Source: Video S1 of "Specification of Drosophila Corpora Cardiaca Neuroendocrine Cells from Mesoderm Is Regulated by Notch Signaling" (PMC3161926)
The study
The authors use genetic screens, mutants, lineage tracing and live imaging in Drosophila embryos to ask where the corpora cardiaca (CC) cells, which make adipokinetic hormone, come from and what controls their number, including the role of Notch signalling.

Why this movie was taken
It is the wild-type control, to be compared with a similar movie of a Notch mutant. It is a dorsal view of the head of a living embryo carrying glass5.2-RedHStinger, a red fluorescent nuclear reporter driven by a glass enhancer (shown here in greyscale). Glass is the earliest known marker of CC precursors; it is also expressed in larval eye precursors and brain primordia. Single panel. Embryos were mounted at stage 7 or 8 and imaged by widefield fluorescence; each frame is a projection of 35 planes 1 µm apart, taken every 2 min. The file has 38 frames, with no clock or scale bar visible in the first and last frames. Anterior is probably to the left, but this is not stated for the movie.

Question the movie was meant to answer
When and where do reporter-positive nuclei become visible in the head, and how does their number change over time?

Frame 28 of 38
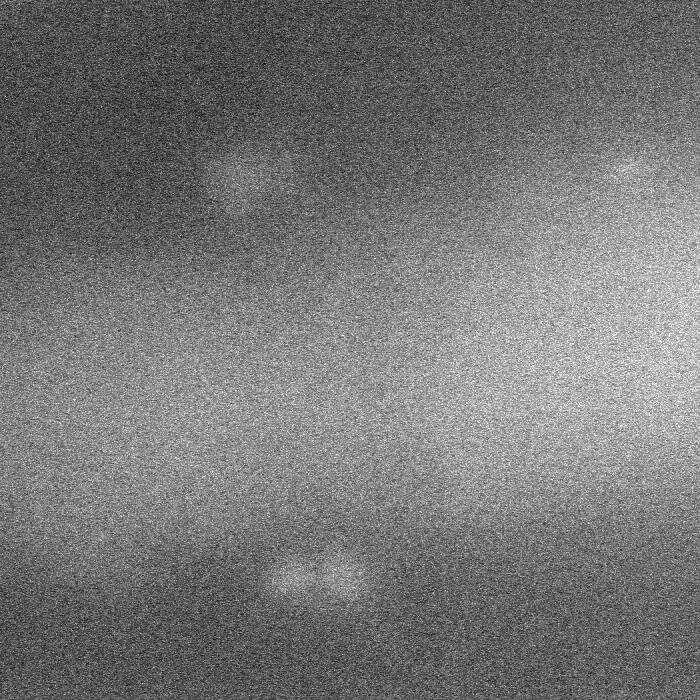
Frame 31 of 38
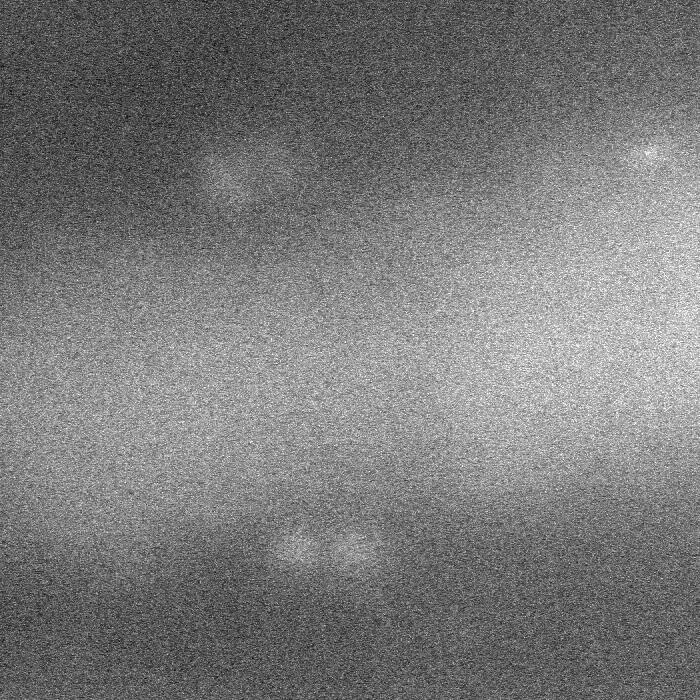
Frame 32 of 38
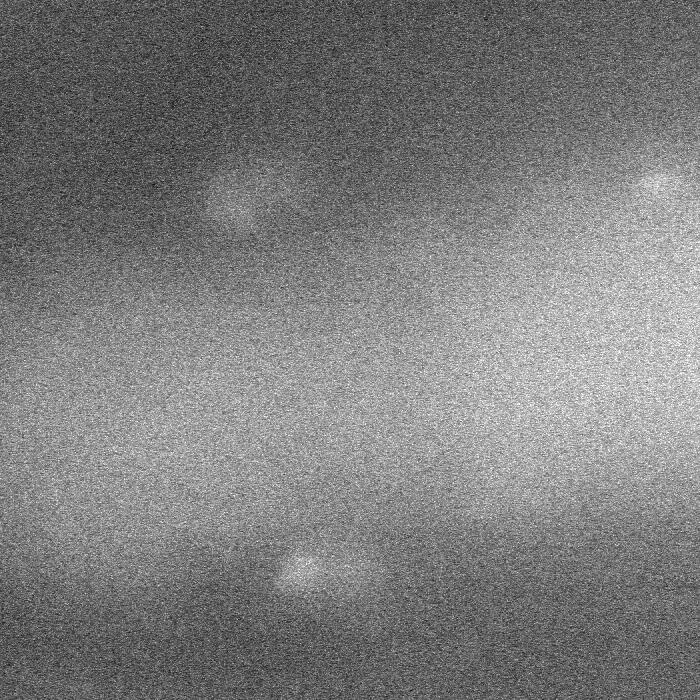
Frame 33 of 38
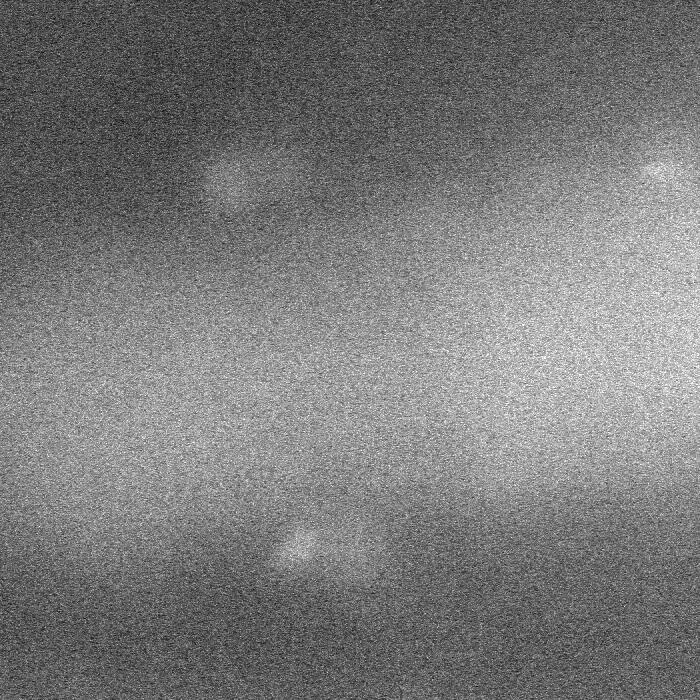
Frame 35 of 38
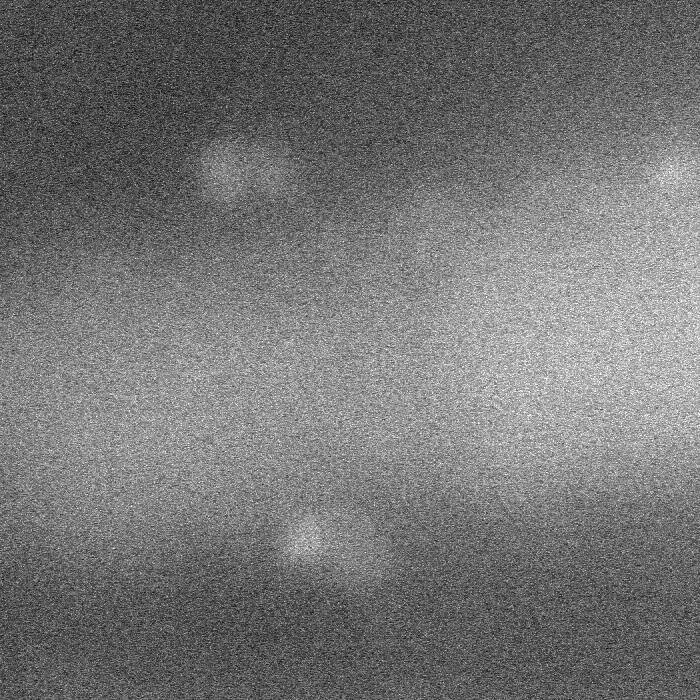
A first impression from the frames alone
The rear subgroup becomes diffuse about 10 min after the split while its neighbour stays compact. Frames: two similar lobes are seen at 27-31. From 32 the rear one becomes a wide dim disc until the end, while the forward one is sharp and brighter. Inference: if the split were a division and the haze a second mitosis of one daughter, only about 10 min would separate them, which is implausibly short for cells at this stage (established knowledge: post-blastoderm cycles have a G2 and are much longer). So at least one event is probably not a mitosis, or the lobes are older nuclei that separated late. The forward cell staying compact also suggests that the pair are out of step or differ in fate or depth. The notes treat the two events separately and do not use this constraint.

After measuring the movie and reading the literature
One of two paired gland precursors suddenly blurs
In one living fly embryo, one of two neighbouring hormone-gland precursor spots turned from a sharp glowing nucleus into a dim, wider disc while its partner stayed sharp, which may be that cell alone entering division about ten minutes after the two visibly moved apart.

In one wild-type embryo, 1 of the 2 lobes of the stronger cluster becomes a dim wide disc. Its sharpness is 12.8-16.7 in all five frames 27-31 and 6.3-9.7 in all seven frames 32-38; its width rises from 20 to 25 px at frame 32 with total signal kept, while the forward lobe brightens. Stage jitter does not explain it. But the rear lobe was already wider and fading from 27 to 30, and the forward lobe broadens somewhat at the end. The observation holds; its onset is less abrupt than stated.

The cause is untested here: no mitotic marker, no z-stack, and the movie ends before two daughters appear. The best inference is entry into mitosis. In the Notch-mutant movie with the same reporter, at least three nuclei lose their compact signal, and compact peaks return in the same regions about 10-14 min later, in larger number; no individual pair of daughters was traced. In fly neuroblasts a nuclear GFP leaks out at prometaphase and returns in late telophase. Defocus or flattening remains possible, since a summed stack keeps total signal and the fade was partly gradual.

The reader argued that two mitoses 10 min apart are implausible, so one event is not a mitosis. This is favoured but not proved. Two components already fit at frames 20-26 and drift apart smoothly. When I injected a fully dispersed group into synthetic images with similar noise, it gave minor width 25 px and peak 42-52; frames 17-26 stay at 16-19 px with higher peaks. Dispersal of just one component is less well excluded. And frames 15-16 come near the dispersed case, just before two lobes appear, so the pair may be daughters of a division at about 28-32 min. That would still separate the events by about 30 min, not the paper's 60. Fate or depth differences are untested.

The paper reads the separation at 60 min as the division of one precursor into two of 'equivalent' intensity. Its Fig. 3I shows the second cell broader and fainter; integrated signals are near equal, peaks are not. Its fixed Glass staining, counted as one cell until mid stage 11, speaks against two nuclei being present early. If my reading holds, the timed division is mis-assigned in this one embryo; the conclusion about Notch is not tested by it.

Reporter leakage in mitosis is known (PMC8491657). What is left as new is one case: a lone hazy cell in a wild-type CC pair, and the doubt about which event is the division. The later part of the 3-h recording, or a chromatin marker, would decide.

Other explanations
1) Rear nucleus moves out of focus or flattens (0.25): a summed widefield stack preserves total signal on defocus, and the gradual fade at 27-30 fits this. Against: stays broad 7 of 7 frames, forward lobe 58 px away sharpens, similar events in the mutant precede more nuclei. 2) The separation is the late stage of a mitosis, as the paper reads it (0.3 for a mitosis within 20-31; against: no dispersal seen at 17-26, injection test). 3) Earlier mitosis at 15-16 (0.35, compatible with the best explanation): group rounds, then becomes two-lobed; against: lasts 2 frames versus 5-7 in the mutant, peak falls only 50 to 44. It would leave about 30 min to the haze, still under the paper's 60 min. 4) Extra dim Glass+ nuclei overlapping the rear lobe (0.07): integral does not jump at 31-32, but it rises to 148 by 38. 5) Stage jitter, display scaling (<0.05): checks.

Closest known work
Nearest opened: PMC3161926 (source): same movie, reads the separation at 60 min as the division and the pair as equivalent. PMC8491657 (opened, NLS passages): NLS::GFP leaves the nucleus at prometaphase and is re-established in late telophase in larval neuroblasts; same behaviour, different cell. Left as new: the haze in 1 of 2 wild-type CC lobes, and the doubt it casts on which event is the division. PMC8828718, PMC3276186 (opened, keyword passages only): nothing on this in those passages. PMC2877730 (abstract only): AKH processing, not precursor division. Searches found no paper on asynchronous mitosis of paired CC precursors; open-access abstracts only, so absence is weak.

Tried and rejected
Corrected: my first mutant sharpness drop '18 to 9' used a box whose edge cut through the nucleus; a check repeats it with free peak detection (19 to below 11). Peak counts are not nucleus counts: one elongated nucleus can give two or three peaks (e.g. lower mutant cell, frames 26-28). Rear disc as two daughters: third component wanders 54-106 px away in frames 27-36; at 37-38 it lies 32 px away with delta chi2 33-42, too weak to claim. Whole-group maximum sharpness does not show the event, because the forward lobe brightens. Upper wild-type cluster as a second haze: no lasting step. Frames 1-4 upper fit unusable (sigma 41 px).

